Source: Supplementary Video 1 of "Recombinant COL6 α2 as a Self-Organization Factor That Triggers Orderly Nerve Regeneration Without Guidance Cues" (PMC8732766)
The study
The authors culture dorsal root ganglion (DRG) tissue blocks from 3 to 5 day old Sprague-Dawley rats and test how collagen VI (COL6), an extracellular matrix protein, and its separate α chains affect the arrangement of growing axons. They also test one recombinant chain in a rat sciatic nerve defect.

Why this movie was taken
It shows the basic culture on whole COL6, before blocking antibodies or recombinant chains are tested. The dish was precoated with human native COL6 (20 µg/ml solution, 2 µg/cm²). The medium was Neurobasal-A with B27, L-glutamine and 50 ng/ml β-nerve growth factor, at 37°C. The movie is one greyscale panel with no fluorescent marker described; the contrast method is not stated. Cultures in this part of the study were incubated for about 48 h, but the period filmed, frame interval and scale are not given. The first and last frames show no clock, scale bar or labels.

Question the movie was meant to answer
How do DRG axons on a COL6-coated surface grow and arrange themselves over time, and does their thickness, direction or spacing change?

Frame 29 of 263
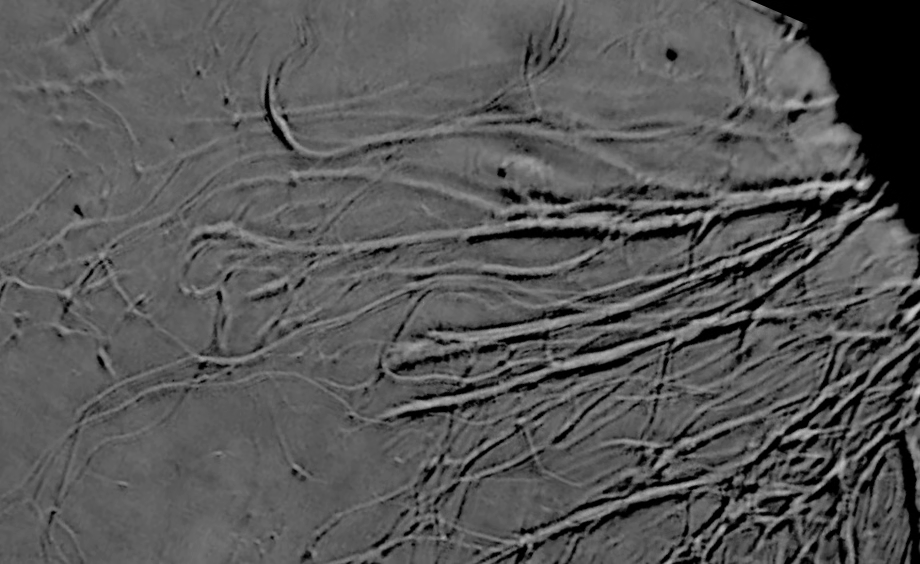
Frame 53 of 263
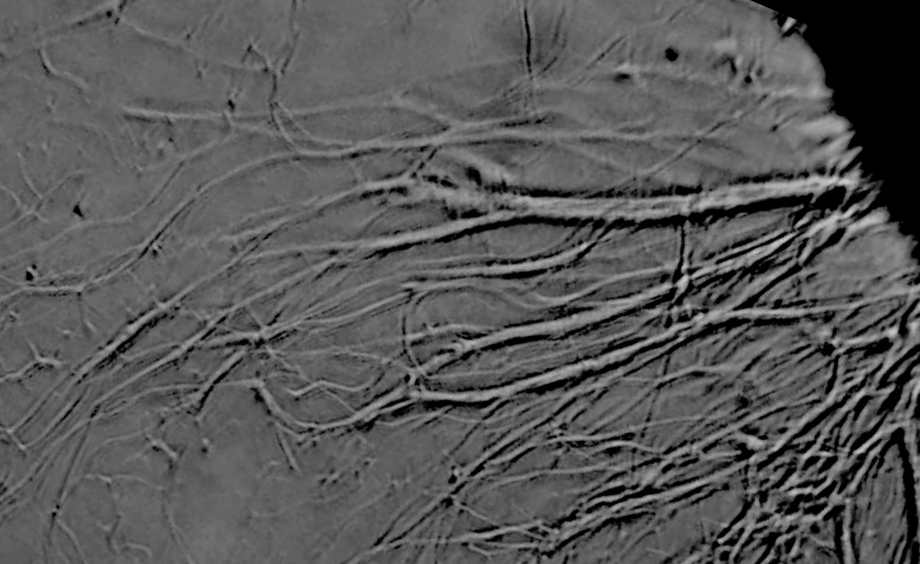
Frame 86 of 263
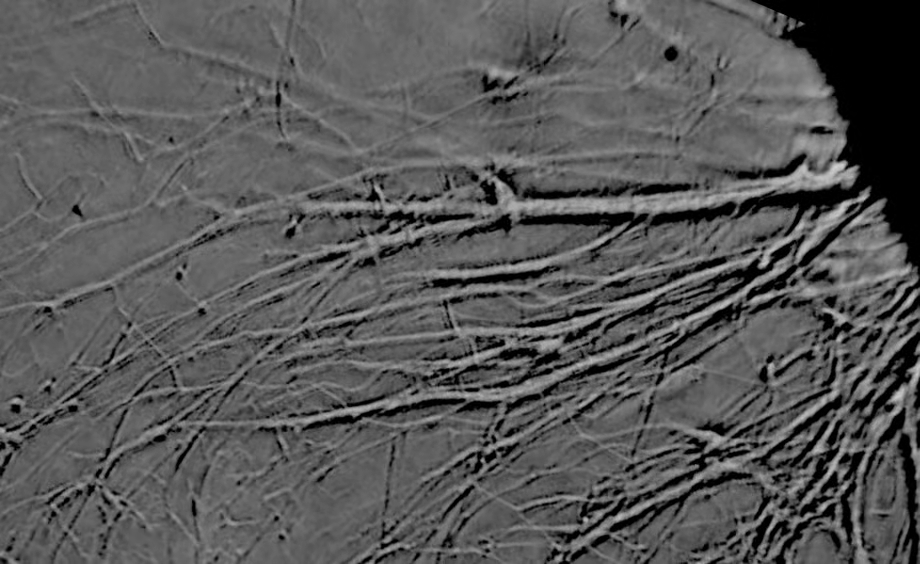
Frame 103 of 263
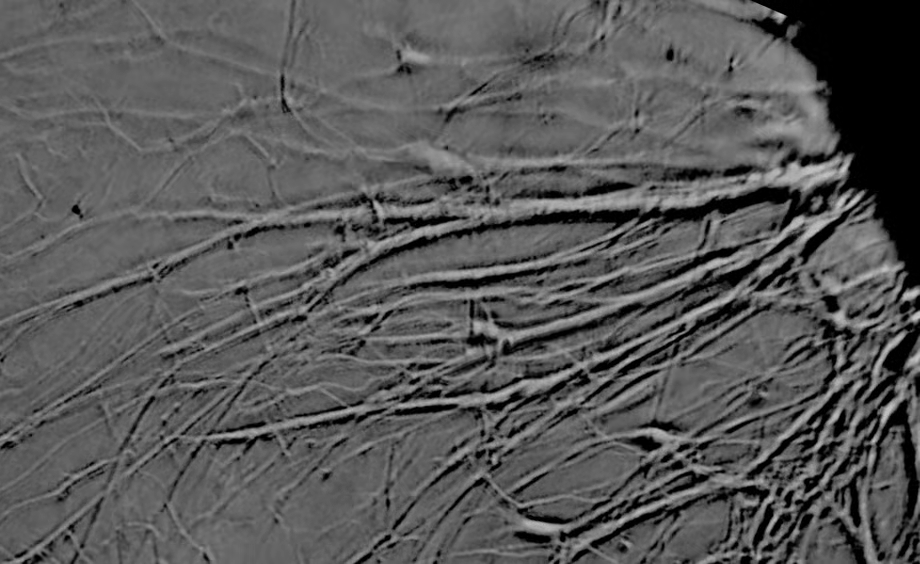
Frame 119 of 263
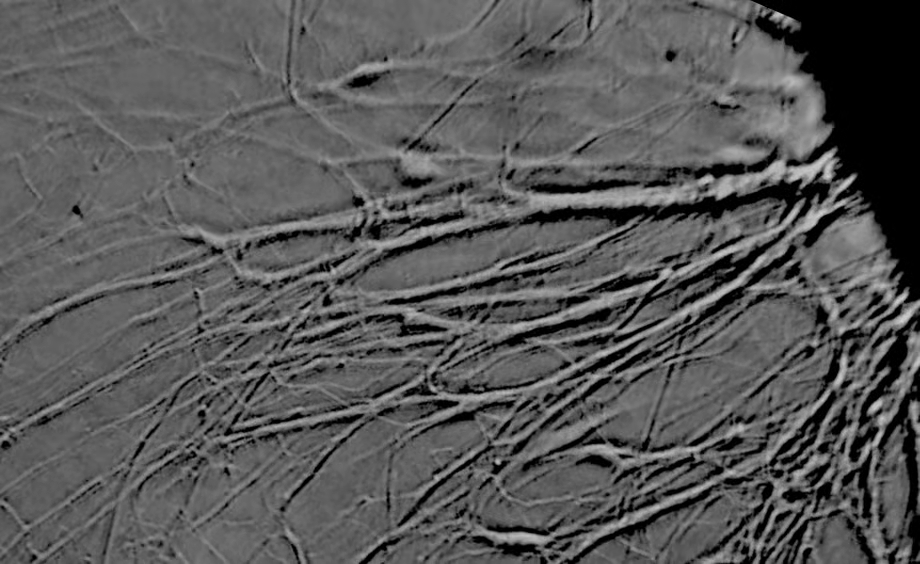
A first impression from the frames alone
Bodies noted separately may be one probable glial cell crossing about a third of the field. Frames: a compact body settles on the future trunk by about frame 29 and sits at the fork until about frame 90. A body then moves outward along an upper neurite (98-148) and fades (161-171). A compact body reappears nearby (180-185), moves out in steps, flattens at 232, is fringed at 240, and is round and bright-edged at 248-263. The positions form a near-continuous path. Inference: this is one cell alternating long halts with short runs and changing between round, strap, spindle, rod and flat forms. If so, several apparent arrivals and losses in the notes are mode changes of one cell. The weak link is the fade at 165-185, which includes a loss of focus.

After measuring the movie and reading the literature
One cell may wander out among growing axons
A pale, shape-changing body moves away from the explant and may be one cell throughout the film, but its identity is lost for about 20 frames while it overlaps a nerve bundle, and its cell type was never labelled.

What is missing comes first. The claim that one cell makes the whole journey needs unbroken tracking, and its glial identity needs a marker. The tracking test came out against closure: none of 6 full-length or gap-crossing free tracks bridged frames 71-92 correctly, and template tracking also failed. No marker, second movie, time scale or uncoated control exists.

A dorsal root ganglion explant sheds glia and other cells as well as axons. In this film one pale, blurred body can be followed by eye in 2 stretches. It is already present at frame 1, rounds up at 20, reaches the fork of the fascicle and halts at 36-58. Free tracking confirms this stretch to frame 70. From 93 to the end a body is visible as a strap, a spindle, a rounded patch, a poorly outlined patch at 231-240 and a round body between strands at 263. Here free tracking supports only parts: up to about 112-131, 150-182 in 3 of 4 runs, and about 187-263 backward. The net shift is about 340 px, 36-37% of the width. Fixed marks stay put.

The reader named 161-185 as the weak link. That is mostly a three-frame focus loss, with the body faintly visible in place. The real weak link is 71-92. The strap vanishes against the trunk by 74-75, reappears at 76-77, and coexists with a pale streak at 80-89 that becomes the body by 93. Place and axis favour one cell, at about 60%; a hand-over inside the fascicle is about 35%.

Speed varies from about 0.3-0.5 to about 3 px per frame, so halts and runs are seen. Distinct forms are not established, because focus and overlying neurites alter the outline. Over 93-263 neighbouring structures moved by +22,+33 px while the body moved -219,+81 px, so carriage is unlikely to explain the outward path, though the weak vertical correlation (0.40) allows some; this measure had no positive control. Glia, fibroblast or macrophage cannot be separated.

The source paper uses the film only for bundles, and none of the passages or culture figures examined describes these cells. The behaviour is ordinary for Schwann cells: cultured cells switch between motile forms (PMC3522601), and glia leave ganglion explants along axons in time-lapse (PMC3241675; PMC3445819). The useful outcome is a corrected track: an earlier start and a gap moved to 71-92.

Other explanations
1. Two cells, with a hand-over in the fascicle at f71-92 (about 35%). FOR: invisible f74-75; strap and streak together f80-89; trackers do not bridge it. AGAINST: same place, axis and look; no separate arrival seen.
2. A swap at f161-185, the reader's stated weak link (about 5%). FOR: focus loss; 1 of 4 free tracks left the body. AGAINST: seen in place through the loss; 3 of 4 tracks stay with it.
3. Carried by moving neurites (about 15% as main cause; a contributor to downward steps). FOR: neighbouring flow and body step correlate weakly in y (r=0.40, 16 segments); it shifts with a neurite at f190-200 and lies off any strand at f250-263. AGAINST: neighbour flow sums to +22,+33 px while the body goes -219,+81 px over f93-263; r=0.15 in x. The flow measure had no positive control.
4. Fibroblast, macrophage or debris (about 30%, debris small). Lengthening and rounding speak against debris; nothing separates fibroblast or macrophage from glia.
5. Focus or compression artefact as the whole effect (below 3%).

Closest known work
Nearest: PMC3522601 (passages opened). Rat sciatic Schwann cells switch spontaneously among unipolar, bipolar and multipolar motile forms (e.g. 56.5% of 23 unipolar cells became bipolar in half an hour) with speed depending on form. Same: a cell changing shape and speed. Differs: isolated cells or nerve explants on laminin, markers, no axons, no COL6.
PMC3241675 (passages opened): time-lapse of S100-positive Schwann cells leaving mouse sympathetic ganglion explants along NGF-grown axons. Differs: ganglion, species, collagen gel.
PMC3445819 (passages opened): same assay; GDNF not required.
Sun et al. 2022: known only through the source paper, not opened.
Left as new: only one unlabelled example on COL6, which adds no new behaviour.

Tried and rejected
Template tracking from f1, f105 and backward from f263 locked onto neurite crossings; the run from f168 held to about f216 and then slipped. Unconstrained line-suppressed paths were captured by the fascicle at f73 onward, from f112-131 onward, and backward beyond f187-205; they confirm only parts of the track. The corridor path is not independent. A debris template check used wrong coordinates and failed; fixed marks were then checked by eye. Blob segmentation merges with neurites, so no shape-against-speed claim is made. Exchange with the upper body was considered and rejected because that body is seen separately.
Could not be run: nuclear or Sox10/S100 label, uncoated control, other movies, real time scale.

